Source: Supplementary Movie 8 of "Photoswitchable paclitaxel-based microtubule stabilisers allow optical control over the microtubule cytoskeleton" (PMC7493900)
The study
The authors made paclitaxel analogues carrying an azobenzene (AzTax), whose shape is switched by light, and test what they do to microtubules in cells in the dark and under light.

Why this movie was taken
It is part of a test of local illumination within one neuron. A cultured primary hippocampal neuron (9 days in vitro; rat in the results, mouse in the methods) expresses EB3-tdTomato (grey), which labels the growing ends of microtubules, seen as moving comets. The neuron is in medium with 1% DMSO and 0.5 µM AzTax3MP, added in its dark form. The boxed region on one process (blue here; called violet or purple in the text) is pulsed with 405 nm light starting 2 min into the film; the inset appears to be an enlargement of it. Spinning-disk confocal, one image every 4 s, clock in min:s from 00:00 to 10:00. Scale bar 20 µm. The same neurons were filmed beforehand in DMSO alone.

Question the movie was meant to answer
Does EB3 activity change over time, inside the boxed region and in the rest of the cell?

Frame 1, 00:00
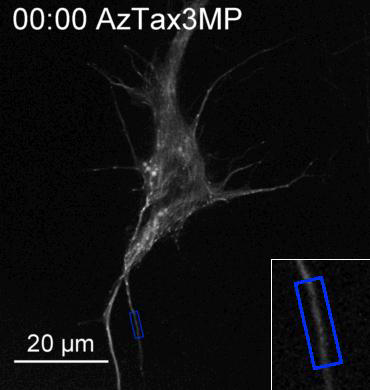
This hippocampal neuron carries microtubules through its cell body and into every process, where they serve as tracks for transport and as structural support. Their plus ends alternate between growth and shrinkage. EB3 recognises the freshly added, GTP-like tubulin at a growing end and falls off as that lattice matures, so each growing end wears a short comet, while EB3 that is free or weakly lattice-bound gives a diffuse background. Taxanes bind β-tubulin inside the microtubule and stabilise the lattice; in other cells this suppresses normal dynamics and disperses EB comets. The experiment asks whether switching AzTax3MP's azobenzene from its dark trans form to cis, in one short stretch of neurite, alters growth there, and whether any effect spreads as switched drug diffuses.

No light pulse has been given yet, so the drug should be mostly trans. EB3 forms fine specks and streaks in the soma and the base of the lower processes, consistent with ongoing growth, though a still cannot prove movement. The larger round spots by the soma edge are probably aggregates or vesicles rather than comets. The targeted neurite is thin and holds little EB3, with no clear comet in the inset, so its few growth events will have to be judged over time.

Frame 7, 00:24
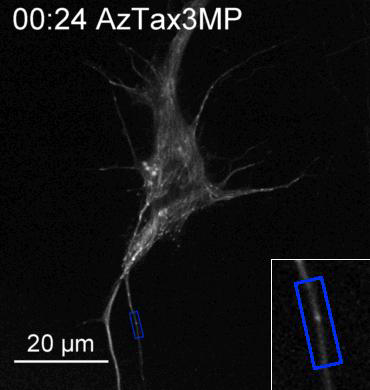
Microtubules keep growing before any photoswitching. In the soma and the tapering base of the lower processes, EB3 specks and short streaks change arrangement from one image to the next, and bright streaks strengthen at the neck of that base by 00:24. This turnover fits plus ends that grow, lose their EB3 cap and are replaced by others. The round spots at the soma edge stay put throughout, which supports reading them as aggregates or vesicles rather than growing ends.

The targeted neurite now shows a compact EB3 spot inside the box, probably a microtubule end growing there. A fainter spot lay slightly nearer the soma at 00:16, but none was clear at 00:20, so one comet advancing slowly away from the soma is possible but not established. Dark AzTax3MP at this dose has therefore not abolished EB3 comets, and this interval serves as part of the cell's pre-light baseline.

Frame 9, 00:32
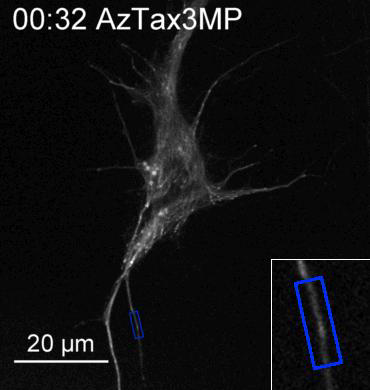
A microtubule in the targeted neurite is probably growing away from the soma. The EB3 spot seen in the box at 00:24 lies further along the neurite at 00:28 and again at 00:32, each time as a short streak along its axis. This makes the earlier suggestion of an outward-moving comet more convincing. It covers very roughly 0.8 µm in 8 s, about 0.1 µm/s, within the range reported for EB3 comets in neurons. It is dimmer at 00:32, perhaps because its EB3 cap is shrinking or because it has drifted slightly out of focus. EB3 also brightens in the neurite just soma-ward of the box, possibly another growing end approaching, though no movement is established yet.

Specks along the lower soma margin and at the base of the side process keep rearranging, so growth continues widely. With mostly trans drug, plus ends can still elongate exactly where light will be given, a useful local baseline.

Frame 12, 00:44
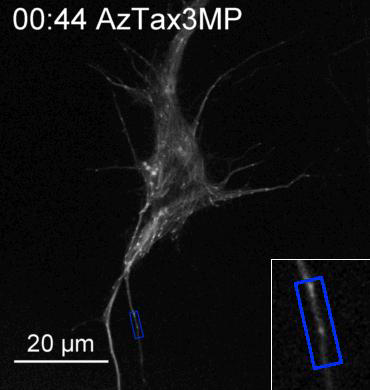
A second microtubule plus end appears to be growing into the targeted stretch from the soma side. The EB3 brightening that lay just soma-ward of the box at 00:32 reaches its border by 00:36 to 00:40 and sits as a short streak inside it at 00:44, which supports the earlier suggestion of an approaching end. It advances roughly 1.3 µm in 12 s, about 0.1 µm/s, similar to the first comet and in the same outward direction.

The first comet is less certain. Its EB3 spot fades at 00:36 and 00:40, and a compact spot at 00:44 lies almost where it was at 00:32. That growing end probably paused or lost its cap, and the new spot may be resumed growth or another end starting there; the earlier outward track is therefore short.

EB3 specks also keep rearranging along the side process and lower soma margin, so growth remains widespread before light.

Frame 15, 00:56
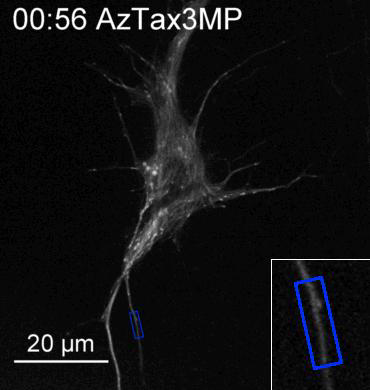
The second microtubule in the targeted neurite probably keeps growing away from the soma, then slows or loses part of its EB3 cap. Its EB3 streak moves further into the box by 00:48, but advances little after that and becomes broad and weak by 00:56, having covered very roughly 1 µm in 12 s. The more distal spot also smears slightly outward at 00:48 and is then gone. Such comings and goings before the light pulse mean that losing a comet later will not, by itself, show a drug effect.

Microtubules also appear to grow into fine protrusions of the soma. Near the base of the side process, EB3 advances about 2–3 µm along one short protrusion, roughly 0.2 µm/s. In another from the lower margin, an EB3 spot sits at the tip at 00:48 and 00:52 and fades by 00:56, probably an end that reached the tip and stopped growing. Several EB3 puncta line the base of the side process by 00:56, so growth remains widespread with the mostly trans drug.

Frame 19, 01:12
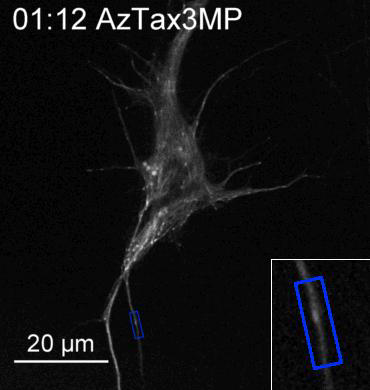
The second microtubule in the targeted neurite was still growing, so my suggestion at 00:56 that it had slowed or lost its cap was premature. Its EB3 spot sharpens by 01:00 and lies further from the soma at 01:04, roughly 0.9 µm in 8 s, before fading. Behind it, another spot appears at 01:04 and probably moves outward to form the short streak seen at 01:12. This is probably a third growing end, although the spacing is tight enough that the two could be confused. Repeated outward growth at about 0.1 µm/s suggests that several plus ends here point away from the soma.

In the side process, the row of EB3 comets spreads outward by 01:00, then becomes sparser and fainter by 01:12. No pulse has been given, so this is normal turnover or slight defocus. EB3 returns to the tip of the lower-margin protrusion at 01:00 and stays there, dimming, perhaps because growth there is blocked by the tip membrane.

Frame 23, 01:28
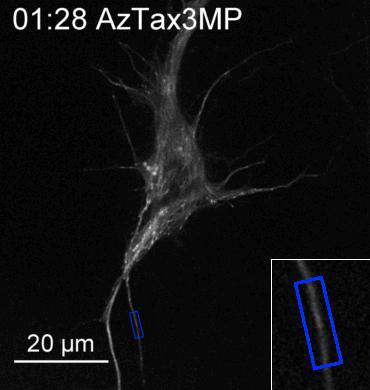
The third growing end in the targeted neurite probably kept elongating, though more slowly than the earlier ones. Its EB3 cap brightens into a compact spot at 01:16, dims at 01:20 and is distinct again slightly further from the soma at 01:24. It has moved only about 0.5 µm in 12 s, roughly 0.05 µm/s, before spreading into a weak streak by 01:28. A brief pause or partial cap loss would explain this, but two closely spaced ends could look similar.

Growth continues elsewhere. At the base of the side process, EB3 probably advances about 1 µm along a short protrusion between 01:20 and 01:28, and a streak brightens at the lower soma margin at 01:24. EB3 puncta are again prominent along the side process, so its earlier fading was temporary, consistent with turnover or focus drift. Before light, both growth rate and comet brightness already vary considerably.

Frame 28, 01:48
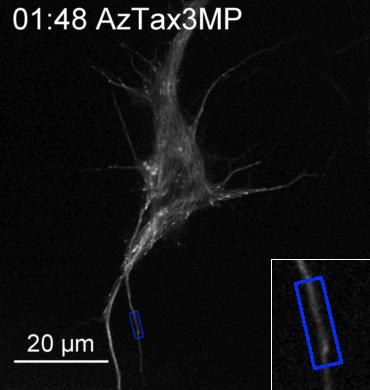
A microtubule in the targeted neurite elongates steadily away from the soma, the clearest growth event there so far. The weak EB3 streak left at 01:28 sharpens into a compact comet by 01:32, then advances in each image to lie near the box's distal border at 01:48. It covers roughly 1.7 µm in 16 s, about 0.1 µm/s, matching the first two ends. This is probably the third end recovering its GTP-like cap after a slow phase, though a new end starting at the same spot would look alike. EB3 also brightens just soma-ward of the box from 01:40, possibly another end approaching.

Growth continues elsewhere: EB3 puncta line the side process, and EB3 at the tip of the short protrusion near its base fades by 01:44. In the lower-margin protrusion, EB3 appears at the tip at 01:32, fades, and returns by 01:48, suggesting repeated growth into the same space. With the pulses due at 02:00, the target still supports sustained elongation in mostly trans drug.

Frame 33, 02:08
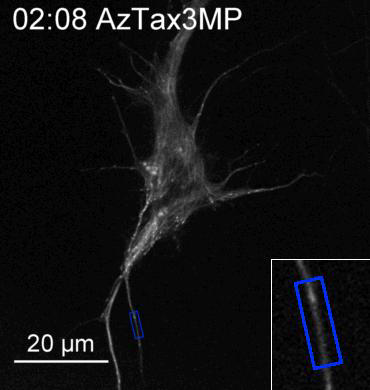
A microtubule is still growing into the targeted neurite as the light pulses begin. The comet near the distal border at 01:48 keeps advancing and leaves the box by about 02:00, covering roughly 1.6 µm in 12 s, so that end completed its run through the target essentially before illumination. The EB3 brightening noted soma-ward of the box then reaches its border at 02:00 and lies inside by 02:04, becoming a brighter streak further along at 02:08. It advances about 0.7 µm in 8 s, close to 0.1 µm/s as before. A mid-box spot at 01:56 could not be followed.

Azobenzenes switch within a pulse, but cis drug must accumulate and occupy the lattice, so seeing no arrest after about 8 s does not yet argue against an effect. Outside the box, EB3 returns along the lower-margin protrusion by 02:00–02:04. Puncta in the side process thin out, but this began before the pulses and resembles the earlier dip at 01:12.

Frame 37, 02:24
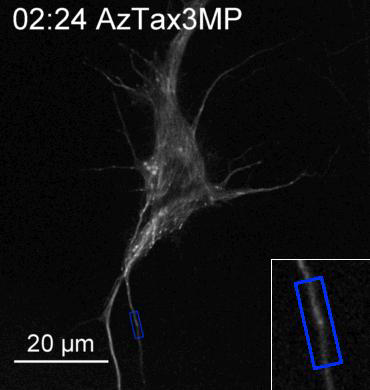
A microtubule in the targeted neurite keeps growing away from the soma through the first 24 s of light pulses. The EB3 comet near the soma-side end of the box at 02:08 moves outward in each image and is close to the middle of the box by 02:24. It covers roughly 1.6 µm in 16 s, about 0.1 µm/s, matching the pre-light runs. Its cap is compact at 02:12 and 02:16, then stretches and dims by 02:24, when its advance may also be slowing. That could be an early effect of cis drug binding the lattice, but comets dimmed and slowed in the same way before light, so one such event does not distinguish them. No new comet is clearly following it into the box.

Growth also continues outside the box. EB3 caps at the lower soma margin keep rearranging and a streak brightens there at 02:16, whereas EB3 in the lower-margin protrusion fades after 02:08. Puncta in the side process remain sparse, within its earlier fluctuation.

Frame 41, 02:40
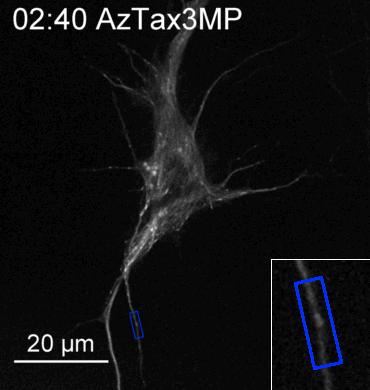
Microtubule ends can still carry EB3 caps in the targeted neurite after 40 s of pulses, but growth there is intermittent. The comet followed to mid-box by 02:24 loses its compact cap at 02:28, leaving diffuse signal. By 02:36 two faint EB3 spots are present, one in the soma-side part of the box and one near the middle. The middle spot shifts outward by very roughly 0.3 µm by 02:40, so new or resumed growth is likely, though one step is weak evidence. It lies close to where the earlier comet disappeared, which could mean that end paused and regained its cap or that another end grew in. Early cis-drug action could favour such pauses, yet similar ones occurred before light.

Outside the box, an end probably grows into the short protrusion at the side-process base, where EB3 extends about 1.5 µm from 02:32 to 02:40. EB3 puncta in the side process recover at 02:32, then smooth out again. In the soma, transient EB3 spots average about 13 per image since the pulses began, against about 17 before them, a small drop that is too short-lived so far to call a trend.

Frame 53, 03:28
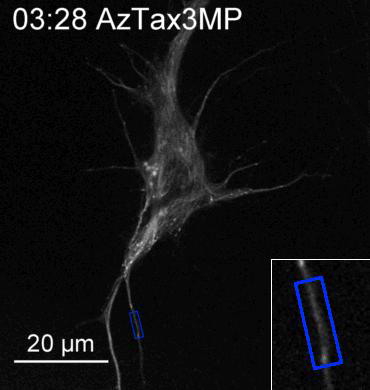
Microtubules in the targeted neurite still form EB3 caps nearly 90 s into the pulses, with slower and more interrupted growth than the best runs before light. The mid-box end did resume growth: its cap moves outward by about 1 µm from 02:36 to 02:52, roughly 0.06 µm/s, then blurs at 02:56. A faint cap further out at 03:08 and a clearer one near the distal border from 03:20 to 03:28 lie on the same path, so this is probably one end pausing and regrowing. A second end appears in the soma-side half at 02:52 and advances by about 0.9 µm until 03:08, again near 0.06 µm/s, before its cap is lost. It shows that growth can also start inside the lit stretch.

Cis drug binding the lattice could cause such slowing and cap loss, but pauses and rates this low also preceded the light, so the effect remains unproven. A bright new EB3 spot just soma-ward of the box at 03:28 may be an approaching end, a useful test of growth into the lit stretch.

Elsewhere, EB3 puncta rearrange along the lower soma margin, the lower process base and the side process. In the soma, however, distinct transient EB3 spots average about 10 per image, against about 17 before light. Growth may therefore be becoming rarer outside the lit stretch too, although the rest of the cell shows less change.

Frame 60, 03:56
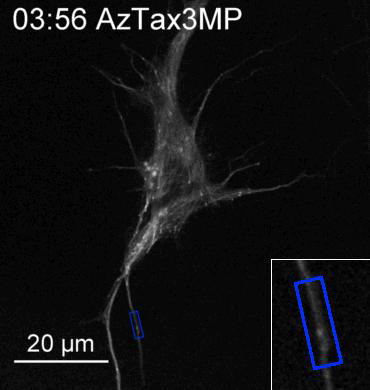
Microtubules still elongate inside the targeted neurite nearly two minutes into the pulses, perhaps somewhat more slowly than before light. The EB3 cap near the distal border at 03:28 dims by 03:36, and a spot lies just beyond the box at 03:44 and 03:48; if these are the same end, it advanced about 1 µm at roughly 0.05 µm/s. Another cap, clear by 03:44 near mid-box, moves outward by about 0.9 µm in 12 s, nearly vanishing at 03:52 before returning at 03:56. Repeated cap loss and recovery would fit partial stabilisation by cis drug, but pre-light ends behaved similarly.

The soma-ward spot from 03:28 fades near the border without a clear entry, so it does not settle whether new ends can grow in. The mid-box end more likely began or resumed growth locally.

Elsewhere, EB3 puncta keep rearranging along the side process and lower soma margin. They look less distinct at the lower process base, but a slight focus change may contribute.

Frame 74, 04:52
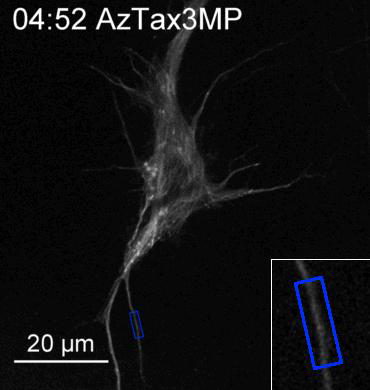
A microtubule grows out through the distal border of the lit stretch more than two minutes into the pulses, at a somewhat slower pace than the clearest runs before light. At 03:56 a faint second EB3 cap lay ahead of the mid-box one, and this leading cap is probably the one that brightens near the distal border at 04:04. It reaches the border by about 04:16 and is beyond it at 04:24, then keeps going to 04:32. That is about 1.8 µm in 28 s, near 0.065 µm/s, against about 0.1 µm/s for the run from 01:32. The mid-box cap itself disappears at 04:00. A compact cap at almost the same place at 04:28 moves outward by about 0.7 µm in 8 s before it is lost by 04:40, so that end probably paused and briefly resumed growth. By 04:52 the box holds mostly diffuse EB3.

Cis drug could be slowing growth or shortening growth episodes, but comparable gaps and slow phases occurred before light. No comet enters from the soma side, although a spot appears just soma-ward of the box at 04:08 and fades there.

Elsewhere, EB3 puncta rearrange in the side process and at the lower process base. Transient EB3 spots now look sparser along the lower soma margin and number about half their pre-light average in the soma, while static lattice detail there stays sharp. Defocus therefore does not readily explain the decline.

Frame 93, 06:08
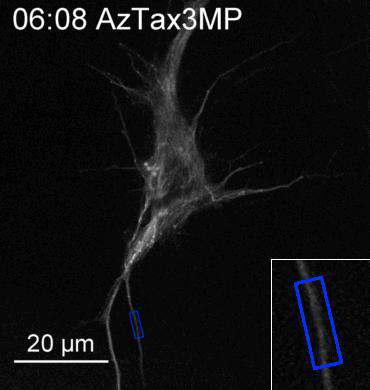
Microtubule growth in the lit stretch continues for one more clear run and then goes quiet. No cap is distinct at 04:56 or 05:00. One then appears in the distal part of the box at 05:04, is close to the border by 05:16 and lies just beyond it at 05:20, about 1.4 µm in 16 s, or 0.09 µm/s. The same end keeps growing in the unlit neurite further out until at least 05:36. More than three minutes of pulses have therefore not stopped plus ends from growing at their pre-light pace.

From about 05:24 to 06:08 no cap can be followed in the box, only diffuse EB3 with weak unevenness. The soma-side half has had no trackable comet since 03:08. The neurite still contains EB3, so the missing element is probably capped, growing ends. This fits cis drug in the lattice making growth less frequent or keeping new ends from growing in.

The decline is not confined to the box. EB3 specks still come and go in protrusions of the lower soma margin, at the lower process base and in the side process, but distinct transient spots in the soma and lower process base have fallen to roughly half their number before light. Drug switched in the box might be spreading, or the dark form may itself be acting slowly as it accumulates. This film cannot separate those causes.

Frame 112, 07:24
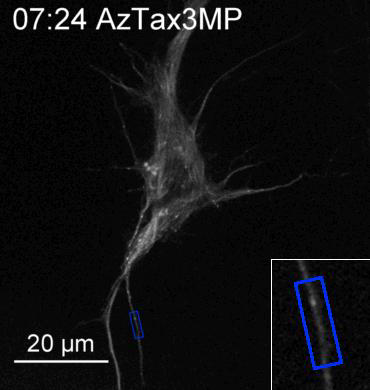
A microtubule grows into the lit stretch from the soma side, ending a quiet spell of about 100 s in which no image of the box held a trackable cap. The approaching end shows a cap soma-ward of the box at 06:40, nearer at 06:48, then not distinctly again until 07:04 at the border. A compact cap is just inside by 07:12, and by 07:24 it lies about 1.2 µm further from the soma, roughly 0.1 µm/s, matching pre-light growth. If these are one end, it paused or lost most of its cap for about 16 s immediately before the lit stretch, then recovered.

This is the first end since 02:00 seen to grow in from the unlit side, whereas others, at 03:28 and 04:08, faded before the border. Five minutes of pulses have thus made entry rare without abolishing it. Cis drug may be lowering the chance of growth, or may be too dilute locally because it diffuses away.

Elsewhere, puncta brighten in the side process around 06:48–07:00 and thin out by 07:24, while specks at the lower soma margin come and go. Growth persists outside the box, but transient EB3 spots remain at about half or less of their pre-light number in the soma and roughly 60% in the lower process base, so the wider decline is sustained.

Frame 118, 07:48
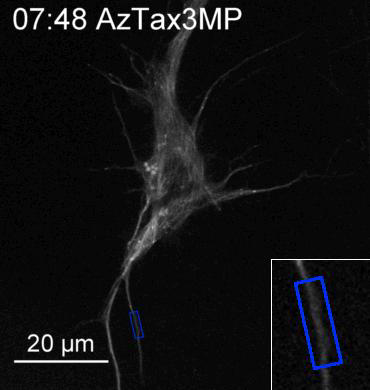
The microtubule end that grew into the lit stretch from the soma side elongates a little further, then loses its EB3 cap partway through. The cap seen just inside the box at 07:24 brightens into a short streak and moves outward at 07:28 and 07:32, roughly 0.8 µm in 8 s, so it still grows at the pre-light pace of about 0.1 µm/s. It dims abruptly by 07:36 with no further advance, and only diffuse EB3 remains through 07:48. The end probably paused or switched to shrinkage, since EB3 does not mark either state.

Cis drug engaging the lattice could produce this pattern of normal entry followed by early loss, but ends also lost their caps mid-box before light, so one run cannot decide it. EB3 brightens just soma-ward of the box by 07:44–07:48, possibly another approaching end.

Elsewhere, EB3 specks persist along the side process and lower process base, but they stay sparse. Transient spots across the soma and its processes are about half as many as before light, with no sign of recovery.

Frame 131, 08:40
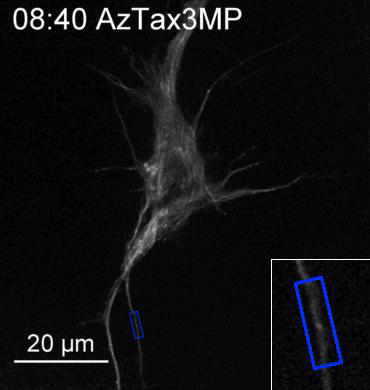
A microtubule end grows up to the soma-side border of the lit stretch and stops there. The EB3 brightening soma-ward of the box at 07:48 gives no comet inside. A brighter cap then appears closer at 08:12, lies just before the border at 08:16, and fades at the border by 08:28 without moving on. A compact spot flashes near mid-box at 08:40, but nothing links it to that end in the images between. It could be a brief growth start or chance unevenness in the diffuse EB3. For almost the whole interval the box thus holds no growing end that can be followed.

Stalling at the edge of the lit stretch would fit a lattice beyond it that cis drug has made less permissive for growth. Yet the previous end crossed the same border at 07:12, and one arrest could be chance.

Elsewhere, EB3 marks the tip of the short protrusion at the side-process base, which reaches about 1–1.5 µm further by 08:32–08:40. This fits microtubule growth keeping pace with an extending tip. EB3 in the side process is smoother, and transient EB3 spots in the lower process base are now about half as frequent as before light.

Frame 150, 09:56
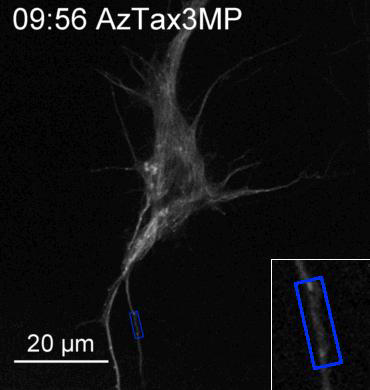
Microtubule growth in the lit stretch stays quiet until more than seven minutes into the pulses, then restarts. The mid-box spot of 08:40 is gone in the next image, and no cap can be followed until 09:20. At 09:24 a cap appears near the middle of the box and moves outward, through about 0.5 µm by 09:28 and 1.1 µm by 09:40. After fading briefly, it lies near the distal border by 09:56. It covers about 1.7 µm in 32 s, close to 0.05 µm/s, slower than the clearest pre-light runs but like the slow phases seen then. A second, brighter cap reaches the soma-side border at 09:52 and is just inside at 09:56, so another end is probably growing in.

The restart begins around the middle of the box, where earlier ends also paused and resumed, perhaps by rescue of the same microtubules. Growth in the lit stretch is therefore rarer than before light but not blocked. Overall EB3 signal in the cell falls by only about 7%, so bleaching is unlikely to hide many caps.

Elsewhere, EB3 specks persist in the soma and lower process base, but distinct transient spots have fallen to well under half and about half of their pre-light numbers respectively. Growth continues cell-wide at a clearly reduced frequency.

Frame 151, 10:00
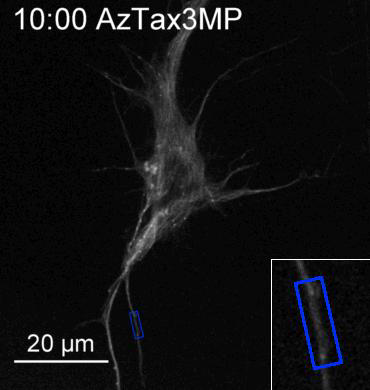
A microtubule end is probably growing into the lit stretch from the soma side as the film closes, eight minutes into the pulses. The bright EB3 cap just inside the soma-side border at 09:56 lies about 0.4 µm further from the soma at 10:00. That is close to the pre-light 0.1 µm/s, though one step is weak evidence, and the cap dims as it moves. The fainter distal cap moves about 0.2 µm further, the slow end of the run that began near mid-box at 09:24.

Elsewhere, an EB3 spot sharpens at the side-process base while EB3 in the short protrusion there fades, within the usual turnover.

Over the whole film, illumination did not abolish plus-end growth in the target, but growing ends became rarer. A cap was detectable there in about three quarters of images before light and about a quarter after 05:00, while some ends that did grow kept their earlier pace. The unlit soma and its processes changed in the same direction: transient EB3 spots fell to about half their pre-light number, with little bleaching and static detail still sharp. The drop is therefore not confined to the lit stretch. It could reflect cis drug that spread, slow action of the dark form, or both.

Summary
Microtubule plus ends in this hippocampal neuron alternate between growth and non-growth, and EB3 marks only the growing ends. Before light (00:00–02:00), EB3 comets turned over in the soma, process bases and targeted neurite. In the neurite, ends grew away from the soma at about 0.05–0.1 µm/s, with one clear run from 01:32 to about 02:00, so mostly trans AzTax3MP still permitted growth. Violet pulses should make cis drug, which would probably stabilise the lattice and suppress growth. For about three minutes ends kept growing in the lit stretch (02:00–02:24, 02:36–02:52, 03:20–03:48, 04:04–04:32, 05:04–05:20), some of them slower, near 0.06 µm/s. No cap could then be followed there from about 05:24 to 07:04. One end grew in from the soma side at 07:12 and lost its cap by 07:36, another stopped at the border at 08:16–08:28, and growth restarted at 09:24 and, from the soma side, at 09:52–10:00. Outside the box, transient EB3 spots in the soma and processes fell from about 64 to 31 per image, first in the soma within a minute or so of the first pulses and later in the lower process base.

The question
Yes, EB3 activity falls over time, both inside the box and in the rest of the cell. In the box, a cap was detectable in about 77% of images before light, 67% from 02:00 to 05:00 and 26% after 05:00. In this neuron's earlier DMSO film, with the same pulsed region, the figures were 77%, 89% and 67%. After the end that entered at 02:00, only two more entered from the soma side, against seven or eight over the same period in DMSO. Growth is made rarer, not abolished, and even the DMSO film has a quiet minute. In the rest of the cell, spots fall by about half, against about 12% in DMSO. Bleaching (about 7%), drift and defocus do not explain this, because static detail stays sharp. By these measures the box is not clearly more affected than the soma, so this film shows drug-associated suppression but does not by itself prove it is local. The soma started with fewer spots than in DMSO (17 against 31 per image). That could be a dark-drug effect or a different focal plane. Cis drug spreading from the box, scattered light, or slow accumulation of trans drug could all produce the wider fall. An AzTax3MP film without pulses would separate them.

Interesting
First, the whole-cell fall may not be particular to this neuron. In the paper's second neuron, transient EB3 spots fell from about 111 to 38 per image over ten minutes with AzTax3MP but held at 121–123 in DMSO. There the fall had already begun in the first two minutes, which favours some slow effect of the drug itself. I am fairly sure of the fall and unsure of its cause. Imaging longer in the dark before pulsing would test it.

Second, every comet I could follow in the targeted neurite moved away from the soma, here and in the DMSO film. This suggests dynamic plus ends point outward, as reported for axons and distal dendrites, whereas proximal dendrites also have soma-directed comets (PMC12876149). EB3 does not report stable microtubules, which in dendrites are often oriented the other way (PMC12718633). Staining for ankyrin-G and MAP2 would identify the process.

Third, ends repeatedly paused, lost their caps or restarted within about 1 µm of the middle of the box, before light (00:32, 01:20–01:32) and after (02:28–02:36, 02:56, 04:00–04:28, 07:36, 09:24), whereas many ran straight through in DMSO. In purified systems, drug-induced lattice defects can act as stable rescue sites and raise catastrophe beyond them (PMC8713758). A similar defect or stable-microtubule boundary is possible, but my confidence is low. Labelling stable, acetylated tubulin afterwards would help.

Fourth, EB3 repeatedly reached the tips of short somatic protrusions, for example at 00:48, 01:32 and 08:32–08:40, sometimes as a tip extended. Microtubules may be invading filopodia and supporting their growth. I am fairly sure of the entry but not of its role. Imaging EB3 with an actin marker while locally inhibiting microtubule growth could show whether entry precedes extension.

